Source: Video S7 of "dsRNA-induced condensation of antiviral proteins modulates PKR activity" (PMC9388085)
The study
The authors transfect cultured human cells with poly(I:C), a synthetic double-stranded RNA (dsRNA), and ask where the dsRNA-sensing kinase PKR is located in the cell and how this relates to its activation. Active PKR phosphorylates eIF2α, which represses translation.

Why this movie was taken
It is part of the live imaging of PKR and a stress granule marker in the same cell. The cells are most likely A549 cells lacking endogenous PKR and RNase L, with mApple-PKR (shown here in magenta) and GFP-G3BP1 (green) stably introduced. G3BP1 marks stress granules, used as a readout of PKR-mediated translation repression. Both channels are overlaid in one panel. The printed clock, apparently time after poly(I:C) transfection (500 ng/mL in the related experiments), runs from 31.5 to 96.0 min, about 1.5 min per frame over 44 frames. The length of the scale bar is not stated for this movie.

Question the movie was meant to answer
How do the distributions of PKR and G3BP1 change over time in a single cell after dsRNA transfection, and are the two related in space and time?

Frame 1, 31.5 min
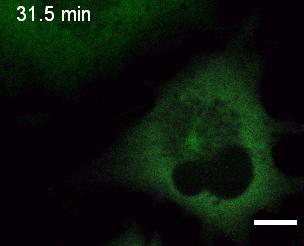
This cell carries a two-step alarm for viral-type RNA. PKR normally sits idle as monomers in the cytoplasm. When several copies bind one long dsRNA they pair, phosphorylate each other and then phosphorylate eIF2α, which starves ribosomes of initiator tRNA. Ribosomes run off, and G3BP1 binds the exposed mRNA and condenses with it into stress granules. Removing RNase L matters because, in other work, its mRNA degradation prevents normal stress granules. The experiment asks where PKR gathers once poly(I:C) enters, and whether that place and time match G3BP1 condensation.

At 31.5 min the alarm does not appear to have gone off. PKR is faint but present throughout the cytoplasm and absent from the nucleus, with no clusters, as expected of a dispersed, idle kinase; small dsRNA-bound complexes would be missed. The large neighbouring cell contains G3BP1 but no detectable PKR. G3BP1 is also spread through the cytoplasm and excluded from the indented nucleus, as expected if most mRNA is still on ribosomes, although translation itself is not measured here. G3BP1 is thinner in a mottled region beside the nucleus, probably because membrane organelles occupy that volume. Within it lies one soft-edged G3BP1 patch, perhaps organelle-free cytosol near the centrosome; it lacks the compact, scattered form of stress granules, but an early assembly cannot be excluded.

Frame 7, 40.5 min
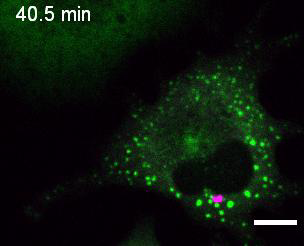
The alarm goes off from one place. PKR starts to gather beside the nucleus at 34.5 min and forms a bright, compact cluster by 36.0 min. It forms at or close to a small G3BP1-poor spot already present at 31.5 min, perhaps a vesicle or lipid particle carrying poly(I:C) that then exposed its dsRNA. PKR elsewhere in the cytoplasm falls by only about a sixth by 40.5 min, so the cluster probably draws on that pool but leaves most of it dispersed. Crowding should favour PKR pairing and autophosphorylation, but activity is not measured; in other cells eIF2α did not enter PKR clusters (PMC9086502).

G3BP1 stays dispersed until 37.5 min, a lag that fits eIF2α phosphorylation and ribosome run-off. At 39.0 min granules appear mainly in the half of the cell around the cluster, even allowing for local cytoplasm thickness; by 40.5 min they fill the cytoplasm, are largest near the cluster, and have depleted dispersed G3BP1. This spread suggests a diffusible signal, probably phosphorylated eIF2α. PKR is not visibly enriched in the granules. The large neighbour stays diffuse, arguing against general imaging stress; because it has no detectable PKR, this also fits granules that need PKR. The older perinuclear G3BP1 patch persists unchanged, so it was probably not an early granule.

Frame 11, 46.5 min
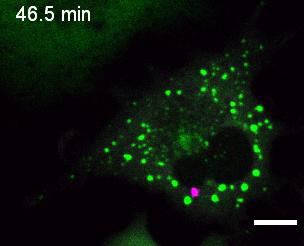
The stress granules first grow and then begin to coarsen. From 40.5 to 45.0 min total granule area nearly doubles and more granules become visible, including in cytoplasm far from the PKR cluster, so the early size gradient weakens. Only between 45.0 and 46.5 min do they become fewer, while total area holds and the average granule enlarges by about a third. Growth fits freed mRNA still recruiting G3BP1, because dispersed G3BP1 keeps falling; the later drop in number fits small condensates colliding and fusing, perhaps along microtubules, or shedding material to larger ones, although some granules may have left the focal plane. Translation probably remains repressed.

The PKR cluster stays single and compact but is not anchored. It shifts back and forth beside the nucleus, with long steps between 42.0 and 43.5 min and again between 45.0 and 46.5 min, perhaps motor-driven or carried by cytoplasmic movement. It touches granules at several moments without visibly mixing with them, and granules it leaves behind persist. PKR and G3BP1 therefore seem to form separate assemblies, probably linked by a diffusible signal. The large neighbouring cell remains diffuse.

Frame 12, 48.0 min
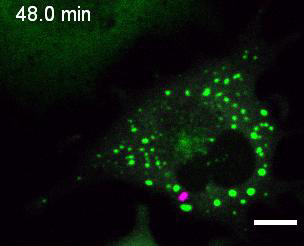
PKR stays in one compact assembly and moves independently of the stress granules. Most granules and the cell's nucleus shift slightly together, which could be cell movement or drift, but the PKR cluster travels the opposite way along the nuclear side. It now sits tightly between two large G3BP1 granules. Directed transport along a microtubule could explain this, though a single step cannot separate that from jostling.

Even wedged between granules, PKR and G3BP1 show no visible mixing. If they were miscible, contact should let them blend or coat one another, so the cluster probably has a different composition, perhaps dsRNA-rich rather than mRNA-rich.

One granule beside PKR has become elongated, which may be two granules joining or one being deformed. Elsewhere the granules largely persist with modest rearrangement, so coarsening has slowed or is too small to resolve in one step. The lasting granules suggest that translation remains repressed, while the large neighbouring cell is still diffuse.

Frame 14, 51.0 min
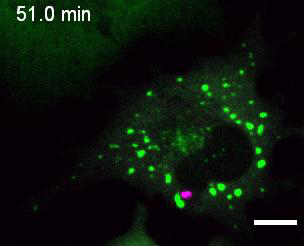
Stress granules keep coalescing, while the PKR cluster touches them without joining. The two large G3BP1 granules that flanked PKR at 48.0 min close up on each other by 51.0 min and appear to form one two-lobed body, leaving PKR pressed against its side. G3BP1 granules thus seem able to adhere to each other but not to blend with PKR, stronger evidence for different compositions than contact alone. The lobes have not rounded into a sphere, so fusion is either recent or slowed by a viscous, RNA-entangled interior; overlap in depth could also mimic joining.

Small granules also thin out across the cytoplasm, and a close pair beside the nucleus becomes one, so coarsening has not stalled as the last note suggested. Granules below the nucleus move toward its indentation further than the nucleus itself moves, probably through cytoskeletal transport or cytoplasmic flow. The persistence of granules fits continued translation repression; the neighbour remains diffuse.

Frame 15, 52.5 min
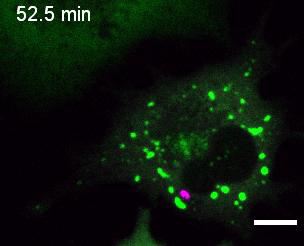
The stress granules are still fusing, and one earlier junction is maturing. The two-lobed G3BP1 body beside PKR has become a smoother rod, which favours true coalescence over overlap in depth. Its failure to round up suggests a viscous interior or pulling by the cytoskeleton. At the nuclear shoulder farthest from PKR, two large granules that were separate at 51.0 min now form one crescent against the nucleus, and another granule in the adjoining row has disappeared, perhaps absorbed or out of focus. Contact and merging therefore do not require PKR nearby.

Granules on the flank opposite this shoulder move toward the nucleus, more than the nucleus itself shifts. This is probably cytoplasmic flow or cell-edge retraction, and such crowding would promote collisions.

PKR barely moves while the nucleus shifts, and its cluster changes from a wide to a slanted oval. It stays compact and unmixed as another granule draws closer, further supporting separate assemblies. The large neighbouring cell remains diffuse.

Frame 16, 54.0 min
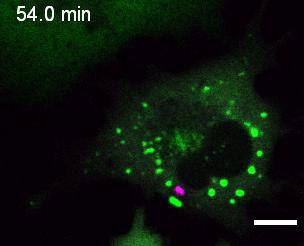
The stress granules behave like fluid bodies that can still change shape, and they begin to dissolve on the side away from PKR. There, small G3BP1 granules fade while dispersed G3BP1 brightens, and total granule area drops by about a sixth in 1.5 min. The nucleus keeps its size and sharp edge, so loss of focus is an unlikely cause; early dissolution is more probable, perhaps as eIF2α phosphorylation declines. The larger perinuclear granules persist, and most granules near PKR do too.

At the nuclear shoulder farthest from PKR, the G3BP1 crescent contracts into a compact oval within 1.5 min, as surface tension would do to a recently fused liquid, although rotation or overlap in depth could contribute. The rod beside PKR does not round up, so a generally viscous interior is a weaker explanation for its shape than before; cytoskeletal confinement is perhaps more likely.

PKR and the nucleus move together this time, and a gap opens between the PKR cluster and the rod. PKR separates cleanly, leaving no visible material behind, which again argues that the two assemblies do not mix. Farther along that flank, one elongated G3BP1 body gives way to two smaller ones, so some contacts may be reversible.

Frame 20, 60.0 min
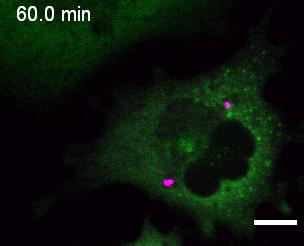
The stress granules dissolve completely, then a second wave begins beside a new PKR cluster. At 55.5 min the small outer granules have mostly gone, the large perinuclear ones remain, and the rod is drawn into a thin string; by 57.0 min essentially none are left. G3BP1 brightens throughout the cytoplasm while the nucleus stays in focus, indicating release. The likely cause is eIF2α dephosphorylation, perhaps by PP1 with GADD34 or CReP, returning mRNA to ribosomes; in virus-infected cells, cycles of eIF2α phosphorylation and dephosphorylation make stress granules oscillate (PMC11234502).

The original PKR cluster survives at similar brightness, so its presence alone does not sustain granules; its kinase may be inhibited, kept apart from eIF2α or outpaced by phosphatase. Most PKR is still dispersed, so running out of free PKR is not the reason.

A second PKR cluster, absent at 55.5 min, appears at 57.0 min across the nucleus and brightens, perhaps on newly released poly(I:C). By 60.0 min small G3BP1 granules fill mainly that half of the cell, a lag of about 3 min versus 4.5 before. This repeat strengthens the idea that fresh clusters launch a spreading signal.

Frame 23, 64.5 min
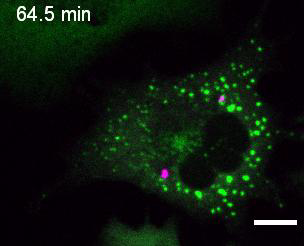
The second alarm now sweeps the whole cell. By 61.5 min G3BP1 granules are bright around the new PKR cluster and along the outer side of the nucleus, while the half toward the older cluster has only faint ones; by 63.0 min granules reach that far half, where they stay small. This again fits phosphorylated eIF2α spreading outward, with the older cluster contributing little: the cytoplasm around it lags although it still holds more visible PKR. Thinner cytoplasm is not the whole reason, because even relative to the G3BP1 present there before the wave, granule signal around the older cluster at 61.5 min is only about a third to a half of that around the new one. From 63.0 to 64.5 min granules enlarge and dispersed G3BP1 falls, much as in the first wave.

The new PKR cluster now shares its spot with G3BP1 signal and has a granule at its edge, unlike the older cluster. This probably reflects contact or overlap in depth, but partial mixing is possible, so complete separation is not certain for every cluster. The large neighbour remains diffuse.

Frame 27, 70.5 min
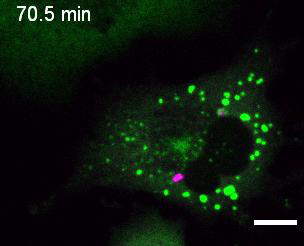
The second wave of stress granules is coarsening. Across the cytoplasm, many small G3BP1 granules give way to fewer, larger ones: number falls by roughly two fifths from 64.5 to 70.5 min while the average granule nearly doubles in area. In the nuclear notch, three large bodies crowd together by 67.5 min, and by 70.5 min they have become one big granule with a second pressed against it. Granules toward the older PKR cluster also thin out but stay small. The lasting granules suggest translation is still repressed.

The newer PKR cluster behaves differently from the older one. It and G3BP1 occupy nearly the same place through successive frames as the pair shifts toward the nucleus, with the strongest overlap at 67.5 min. Passing overlap in depth is therefore less likely than I suggested, and tight adhesion or partial mixing more so; at this resolution the two cannot be told apart. Both signals then dim and blur together by 70.5 min without the PKR spot shrinking, which fits the pair leaving the focal plane or moving during the exposure better than disassembly. The older cluster stays bright and free of visible G3BP1, so PKR clusters may differ in composition or age.

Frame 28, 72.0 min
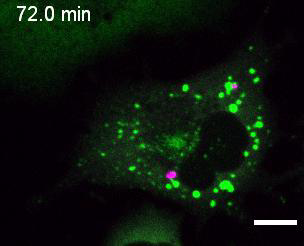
The newer PKR assembly shifts away from the nucleus. The faint PKR-G3BP1 body beside the nucleus is gone, and a clearer PKR spot now sits farther out, pressed against a large G3BP1 granule. If it is the same cluster, it moved outward much farther than the slight shift of the nucleus, a step as long as the older cluster's largest ones, perhaps carried along microtubules. A fresh cluster cannot be excluded. PKR and G3BP1 now lie side by side, so adhesion explains their earlier overlap better than lasting mixing.

The older PKR cluster moves roughly with the nucleus, while two granules close in on it. One extends a thin G3BP1 neck to its edge, suggesting that granules can stick to this cluster too, although G3BP1 does not visibly enter it.

In the nuclear notch, the two touching granules now form one lobed body, so coalescence continues. The lasting granules fit ongoing translation repression; the neighbours remain diffuse.

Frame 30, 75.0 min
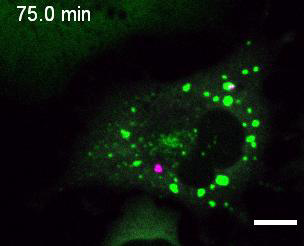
The stress granules keep fusing and rounding, while the older PKR cluster pulls free of them. In the nuclear notch, the lobed G3BP1 body becomes one smooth, compact granule by 75.0 min. This is liquid-like relaxation over a few minutes, so these granules still have a fluid interior late in the second wave. Small granules also gather into larger bodies along the outer side of the nucleus and in the far half of the cell, which had lagged.

The older PKR cluster moves away from the nucleus by more than the nucleus shifts, mostly after 73.5 min, perhaps by motor transport. The two granules beside it stay behind and appear to join each other. The G3BP1 neck seen at 72.0 min was therefore at most a weak, reversible contact.

The newer PKR cluster stays with its granule, changing position around it and overlapping its edge again at 75.0 min. That suggests longer-lasting surface adhesion, though partial mixing remains possible. Granules persist and the neighbours stay diffuse, consistent with continued repression in this cell.

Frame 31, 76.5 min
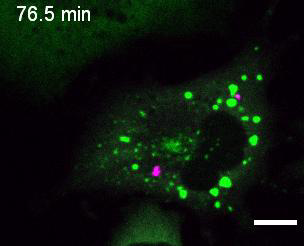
The newer PKR cluster slips off its granule without taking G3BP1 with it, so adhesion now explains their association better than mixing. At 75.0 min PKR overlapped the granule's edge; by 76.5 min it is a separate spot, nearer the nucleus, in the gap between two large G3BP1 bodies. The granule it left is now teardrop-shaped, its tail beside PKR and pointing at the other granule. PKR adhesion may have pulled it, or it may be starting to fuse with its neighbour or have absorbed the small granule that was next to it.

Coalescence continues. On the outer side of the nucleus, a two-lobed G3BP1 body becomes one compact granule. In the notch, a granule moves toward the largest one by more than the nucleus shifts, and the small granule between them disappears, probably absorbed.

The older PKR cluster becomes elongated and slightly two-lobed, perhaps through deformation or rotation. It moves much like nearby granules, so local cytoplasmic flow explains this step without motors. Continued granules suggest lasting translation repression.

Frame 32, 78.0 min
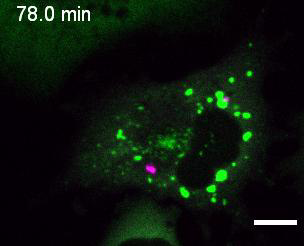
The tail on the granule beside the newer PKR cluster was probably an early fusion bridge. By 78.0 min the teardrop and its large G3BP1 neighbour form one two-lobed body with a thick neck, making pulling by PKR a weaker explanation for the tail. The PKR cluster sits in the crook of that neck and again overlaps the G3BP1 edge, with its own signal unchanged. Repeated detachment and return favours weak surface adhesion, though overlap in depth could contribute. PKR might help hold granules together, but similar mergers occur without it: a two-lobed body on the older cluster's side of the nucleus becomes one smooth oval.

In the far half of the cell, a rod-like granule becomes three-lobed, perhaps by catching smaller ones. The older PKR cluster changes tilt but travels much like the nucleus and perinuclear G3BP1 patch, while a nearby granule moves a different way, so local cytoplasmic movement is not uniform. Persistent granules fit continued repression.

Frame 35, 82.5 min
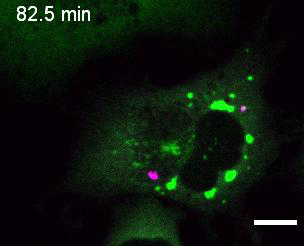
The second wave of stress granules is probably starting to dissolve. By 82.5 min the small G3BP1 granules in the far half of the cell have mostly faded and the outer ones have shrunk, while dispersed G3BP1 brightens and the large perinuclear bodies persist. This resembles the first dissolution at 54.0-55.5 min, so phosphatase is probably again overtaking PKR and mRNA may be returning to ribosomes. Both PKR clusters remain, so their presence still does not guarantee granules.

Meanwhile the large granules keep merging. The two-lobed body near the newer PKR cluster stretches into a chain with a thin waist at 79.5 min, recompacts by 81.0 min, then gains a lobe, apparently from a nearby granule. PKR slides to the chain's end and detaches, so it is not needed to hold granules together. Once free, it overlaps some G3BP1 signal, perhaps the small granule beside it at 81.0 min; some mixing remains possible.

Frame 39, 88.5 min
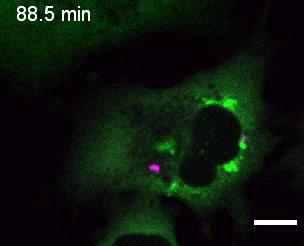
The second wave of stress granules is dissolving, confirming the turn suspected at 82.5 min. Dispersed G3BP1 brightens across the cytoplasm as granules shrink, so mRNA is probably re-entering translation after phosphatase overtakes PKR. Small outer granules vanish by 88.5 min, while larger perinuclear ones outlast them, as expected if loss occurs at the surface. Dissolution is slower than in the first wave, perhaps because these bodies grew larger.

The large granules also break up: those at the nuclear end nearest the older PKR cluster fragment by 85.5 min and fade into haze, while the chain is drawn into a strand along the nucleus. Weakening RNA contacts, with cytoskeletal pulling, could explain this.

Both PKR clusters survive. The newer one still overlaps G3BP1 at 84.0 min but has lost it by 85.5 min, so that signal was probably an attached granule rather than a lasting mixture. It then travels along the nucleus and touches another shrinking granule, dimming by 88.5 min. The perinuclear G3BP1 patch persists, again behaving unlike a granule.

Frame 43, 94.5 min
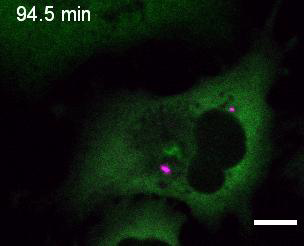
The second wave of stress granules ends. Granules at the nuclear end away from the notch are gone by 90.0 min, while those along the outer side and notch flatten into fragments. Total granule area halves between 88.5 and 90.0 min and loses about three quarters of the rest by 91.5 min, when only a G3BP1 haze remains; it evens out by about 94.5 min. Free protein should cross this distance within seconds, so the lingering haze probably contains G3BP1 still bound to slowly moving mRNA. The collapse speeds up at the end but never becomes as abrupt as in the first wave; acceleration is expected if RNA contacts fall below a threshold once phosphorylated eIF2α drops. Translation has probably recovered, though it is not measured.

Both PKR clusters outlast the granules. The newer one travels along the nucleus by 90.0 min and brightens again, so its dimming at 88.5 min was not disassembly. Both end slightly dimmer than at 87.0 min, the older one by about a sixth, perhaps through focus or slow release of PKR. PKR clustering therefore precedes each wave but does not need granules to persist, nor does it sustain them. No new cluster or third wave appears, and the neighbours remain diffuse.

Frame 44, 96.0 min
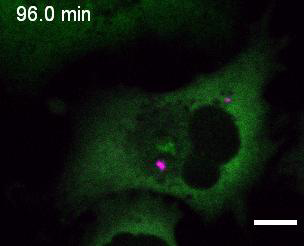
The cell ends the movie with its stress granules gone but both PKR clusters still present. G3BP1 stays evenly dispersed with no granule re-forming, so mRNA is probably back on ribosomes and phosphatase is keeping eIF2α phosphorylation below the granule threshold, though neither is measured.

The older PKR cluster, the perinuclear G3BP1 patch and the nucleus shift together with the neighbouring cells, so this step is mostly drift of the whole field. The newer PKR cluster also moves slightly away from the nucleus and dims. Its earlier dimming reversed, so focus is as likely as disassembly.

Over the movie, each granule wave begins minutes after a new PKR cluster appears and starts on that cluster's side, yet both waves end while clusters remain. New clustering may therefore trigger a pulse of signalling, after which older clusters become inactive, isolated from eIF2α or outpaced by phosphatase. One cell cannot prove causation.

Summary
PKR senses dsRNA by binding and pairing on it. Active PKR phosphorylates eIF2α, ribosomes run off, and G3BP1 condenses with the exposed mRNA into stress granules.

At 31.5 min G3BP1 and PKR were both dispersed in the cytoplasm, PKR faintly. One PKR cluster formed beside the nucleus at 34.5-36.0 min, while most PKR stayed dispersed. Granules followed at 39.0 min on its side and filled the cytoplasm by 40.5 min, grew until about 45 min, then coarsened by merging (51.0 min). They faded from 54.0 min, first on the side away from the cluster, and were gone by 57.0 min although the cluster remained.

A second cluster appeared across the nucleus at 57.0 min. New granules arose on that side by 60.0 min and reached the far half by 63.0 min. They fused and rounded (70.5-78.0 min), shrank from about 82.5 min and were gone by about 94.5 min. At 96.0 min G3BP1 was dispersed again, with both clusters still present.

Two pulses of repression, each ended by eIF2α dephosphorylation, would explain this and fit the stress granule oscillation known from infected cells (PMC11234502), but neither eIF2α phosphorylation nor translation was measured.

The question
The movie answers it clearly for this cell's distributions, but only partly for the relationship. PKR concentrates into two mobile clusters, while G3BP1 cycles twice between dispersed and granular. They are related in time at onset: granules follow each new cluster by about 3-4.5 min (34.5-39.0 and 57.0-60.0 min) and start on its side. They are not related at the end, since clusters outlast both waves (57.0 and 96.0 min); in another cell of the study, granules also vanish while a cluster remains. In space, they are mostly separate assemblies that touch: the older cluster shows no visible G3BP1 (51.0, 70.5 min), whereas the newer one overlaps granules transiently (67.5, 78.0 min), probably by adhesion. Other work likewise finds that PKR does not enrich in dsRNA-induced granules (PMC11234502). Cause and PKR activity remain unproven.

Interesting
1. Old clusters persist without granules, and the older one's side lagged in the second wave. Most PKR stays dispersed throughout, so clusters do not act by using up the free pool; they may signal briefly and then become inactive, or hold active, dsRNA-bound PKR away from eIF2α. Published views differ: clusters excluded eIF2α and limited its phosphorylation in one study (PMC9086502), but correlated with translation repression in another (reviewed in PMC11234502). The persistence is certain; the mechanism is a guess. Imaging an eIF2α-phosphorylation or translation reporter, staining for phospho-PKR by cluster age, and blocking GADD34 or CReP would separate inactive kinase from phosphatase dominance.

2. Granulation spreads from the cluster's side. This suggests a diffusible signal, probably phosphorylated eIF2α. Cytoplasm thickness does not account for the gradient, and another cell of the study shows granules starting at the end that holds its cluster, though a third, imaged every 2.5 min, shows no clear gradient. I am fairly sure of the spread here, less of the signal. Faster 3D imaging of many cells, with fluorescent poly(I:C), could map it.

3. A perinuclear G3BP1 patch survives both waves, and by 96.0 min the older PKR cluster lies closer to it than at 51.0 min. The patch may mark the centrosome region, with clusters delivered there for clearance. The patch's persistence is clear; its identity and directed delivery are uncertain. Centrosome and autophagy markers, plus dynein inhibition, would test this.

